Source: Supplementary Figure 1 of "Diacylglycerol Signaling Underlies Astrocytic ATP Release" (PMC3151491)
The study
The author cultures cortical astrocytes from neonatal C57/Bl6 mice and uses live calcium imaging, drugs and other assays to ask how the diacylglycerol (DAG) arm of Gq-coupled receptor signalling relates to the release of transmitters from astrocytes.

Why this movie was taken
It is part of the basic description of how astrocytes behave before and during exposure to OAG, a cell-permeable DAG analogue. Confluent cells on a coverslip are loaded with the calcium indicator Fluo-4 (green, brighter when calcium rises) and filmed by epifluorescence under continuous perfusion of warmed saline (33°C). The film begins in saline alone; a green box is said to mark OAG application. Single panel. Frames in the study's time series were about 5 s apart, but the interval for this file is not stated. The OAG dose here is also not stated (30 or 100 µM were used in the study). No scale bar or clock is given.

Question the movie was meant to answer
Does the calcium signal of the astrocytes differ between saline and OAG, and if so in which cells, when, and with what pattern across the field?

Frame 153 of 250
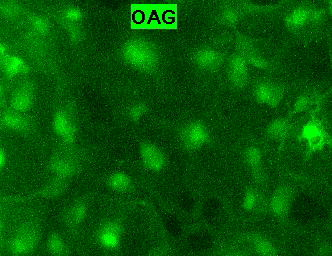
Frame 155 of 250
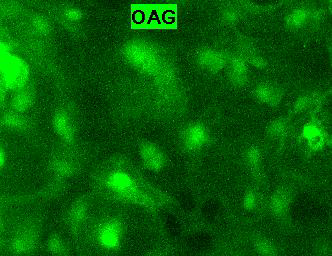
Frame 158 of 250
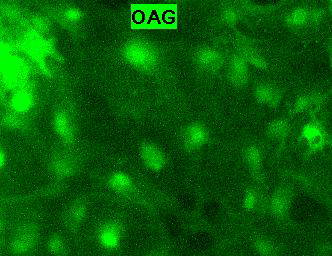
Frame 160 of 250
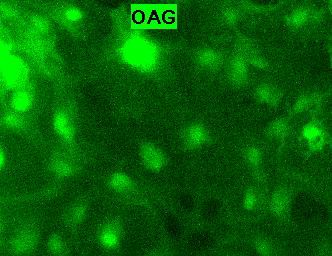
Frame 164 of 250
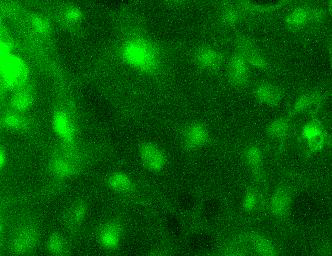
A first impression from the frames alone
The cell that was active in saline becomes the longest responder and the apparent focus of a local stepwise recruitment. Seen: the edge astrocyte had one of the clearest saline transients (about 30-45). It then rises at 153-155, stays at display ceiling until about 181, and its neighbours flare in order (rounded soma, pointed cell, upper-edge soma, inner soma) over about ten frames. They recover while it stays high, with no visible second round. Inference: its baseline excitability may predict its OAG response. Spread by IP3 or ATP followed by refractoriness would fit, but shared OAG exposure could also produce the sequence.

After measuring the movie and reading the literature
Edge cell does not lead its neighbours
One mouse astrocyte that was active before a drug later stayed bright while its neighbours flared, but it was neither the longest responder nor a demonstrable trigger, and the neighbours' joint flare is not clearly more than chance.

Cultured astrocytes exposed to the diacylglycerol analogue OAG spike through released ATP. The first reader proposed that one edge astrocyte, already active in saline, became the longest responder and the focus of a local sequence.

The counts speak against that role. A bottom cell with no detected saline onset stayed far above rest for 113 frames, against 32 for the edge cell; the edge cell's high resting signal makes it saturate easily. Neighbours followed 1 of its 3 events. At 152-153 an upper-edge soma, 81 px away, lit as early as it did. Order then fits distance from the edge cell poorly (rho 0.36, p 0.22, 7 cells), and looks good (0.80) only if that first rise is ignored. Saline activity did not correlate with OAG peak or duration across 30 cells, although only two cells had clear saline events, so power is low.

The brightness changes themselves are real. The edge cell brightened at frame 31, jumped at 153-154, stayed at the display ceiling until about 180 and remained raised to the end. Unclipped rim pixels confirm the plateau and its step down at 181-183. Neighbours rose at 156-160 and mostly recovered. There is no measurable drift and there are no repeated frames.

Is the joint flare more than chance? Seven of 8 nearby cells, against 6 of 21 farther ones, fired in frames 153-163. Partly corrected scans gave p 0.013-0.024, but correction for place, time, window and neighbourhood size gave 0.107 and 0.144. With varied criteria, 13 of 30 uncorrected scans fell below 0.05. Outside this patch near cells coincide no more than chance. So clustering in this one event is suggestive, not shown.

No cause was tested here. The paper shows that OAG responses need P2 receptors, extracellular ATP and vesicle filling, while carbenoxolone increased them. It calls this film uncoordinated and reports no waves; my corrected test does not contradict it. None of its six figures plots position or neighbour order.

Mixed sustained and spiking responses are documented for cultured astrocytes, as is a persistent cell with transient neighbours after mechanical stimulation. Nothing established here is new. My verdict, an inference: culture-wide OAG drive with ordinary cell differences suffices, with local coupling possible at about 35%. Many OAG fields with position-shuffled onsets, with and without P2 and gap-junction block, would decide it.

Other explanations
A. Regenerative spread from the edge cell by ATP or IP3 (10%). For: 6 of 6 neighbours follow within 8 frames at 153. Against: 1 of 3 events only, simultaneous upper-edge onset, order p 0.22. The 153 event is larger, so failure of the two small events is not decisive. No blocker was applied in this movie; untested.
B. Common or multi-start local coupling, including an initiator outside the frame (25%). For: the cell is cut by the border and the two starts are 81 px apart. Against: scan p 0.107-0.144. Cannot be tested here.
C. Shared OAG exposure, possibly reaching or taking effect late in this patch, plus chance (50-65%, the default above). For: distant cells (x195, x119, x109, x208) also fire at 154-156; the patch was largely quiet at 112-122 and 139-149 while 12-13 of 21 far cells fired. Against: 3 of 8 patch cells had already fired at 99-109, so OAG was not simply late.
D. Movement or perfusion artefact (<3%). Against: drift 0.1 px or less; rises follow cell outlines at different times.
E. Plateau as calcium overload or damage (15%, about the plateau only). For: raised signal to the end in edge and bottom cells. Against: outlines persist and the plateau steps down at 181-183.

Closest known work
Nearest: PMC5640625 (opened): cultured astrocytes after touching one cell; persistent calcium in touched and proximal cells (gap junctions), transient in distal cells (ATP). Same: one persistent cell with transient neighbours. Differs: known mechanical initiator and a repeated wave; here OAG, one event, no proven initiator.
PMC3201978 (opened): cultured astrocytes given ATP, glutamate or histamine show single, burst, repetitive or sustained responses, heterogeneous within one treatment. Same: plateau and spiking cells side by side. Differs: direct agonists, not OAG.
PMC3151491 (source, opened): same movie, ATP- and P2-dependent, said to be uncoordinated; no spatial statistics.
PMC5648524 (opened): active and dormant astrocyte subgroups in brainstem slice culture; the passages read do not relate baseline activity to plateau.
PMC10547170 and PMC9247335: not opened, search results only; local ATP communication and spontaneous waves in human astrocyte cultures.
Left as new: nothing established; at most a possible local burst under OAG alone, one patch, not significant after correction.

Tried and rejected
My first draft treated the burst as significant clustering; the fully corrected scan withdrew that. Other tests: drift, duplicates, clipping; saline index against four OAG measures, with and without the edge cell, no correlation; onset order with permutation, depends on one cell's onset; alternative foci; near-pair coincidence, whole-field excess at short lags (p 0.002-0.08), none without the left patch; scan under five onset criteria, two neighbourhood sizes and three windows, 13 of 30 below 0.05 uncorrected and 2 of 30 with their maximum elsewhere; response duration at several thresholds and on unclipped rim. ROIs were hand-placed on somata and not checked by a second segmentation. Literature searches returned no paper on saline activity predicting an OAG plateau. Not runnable: repeats across fields, P2 or gap-junction block with position data.

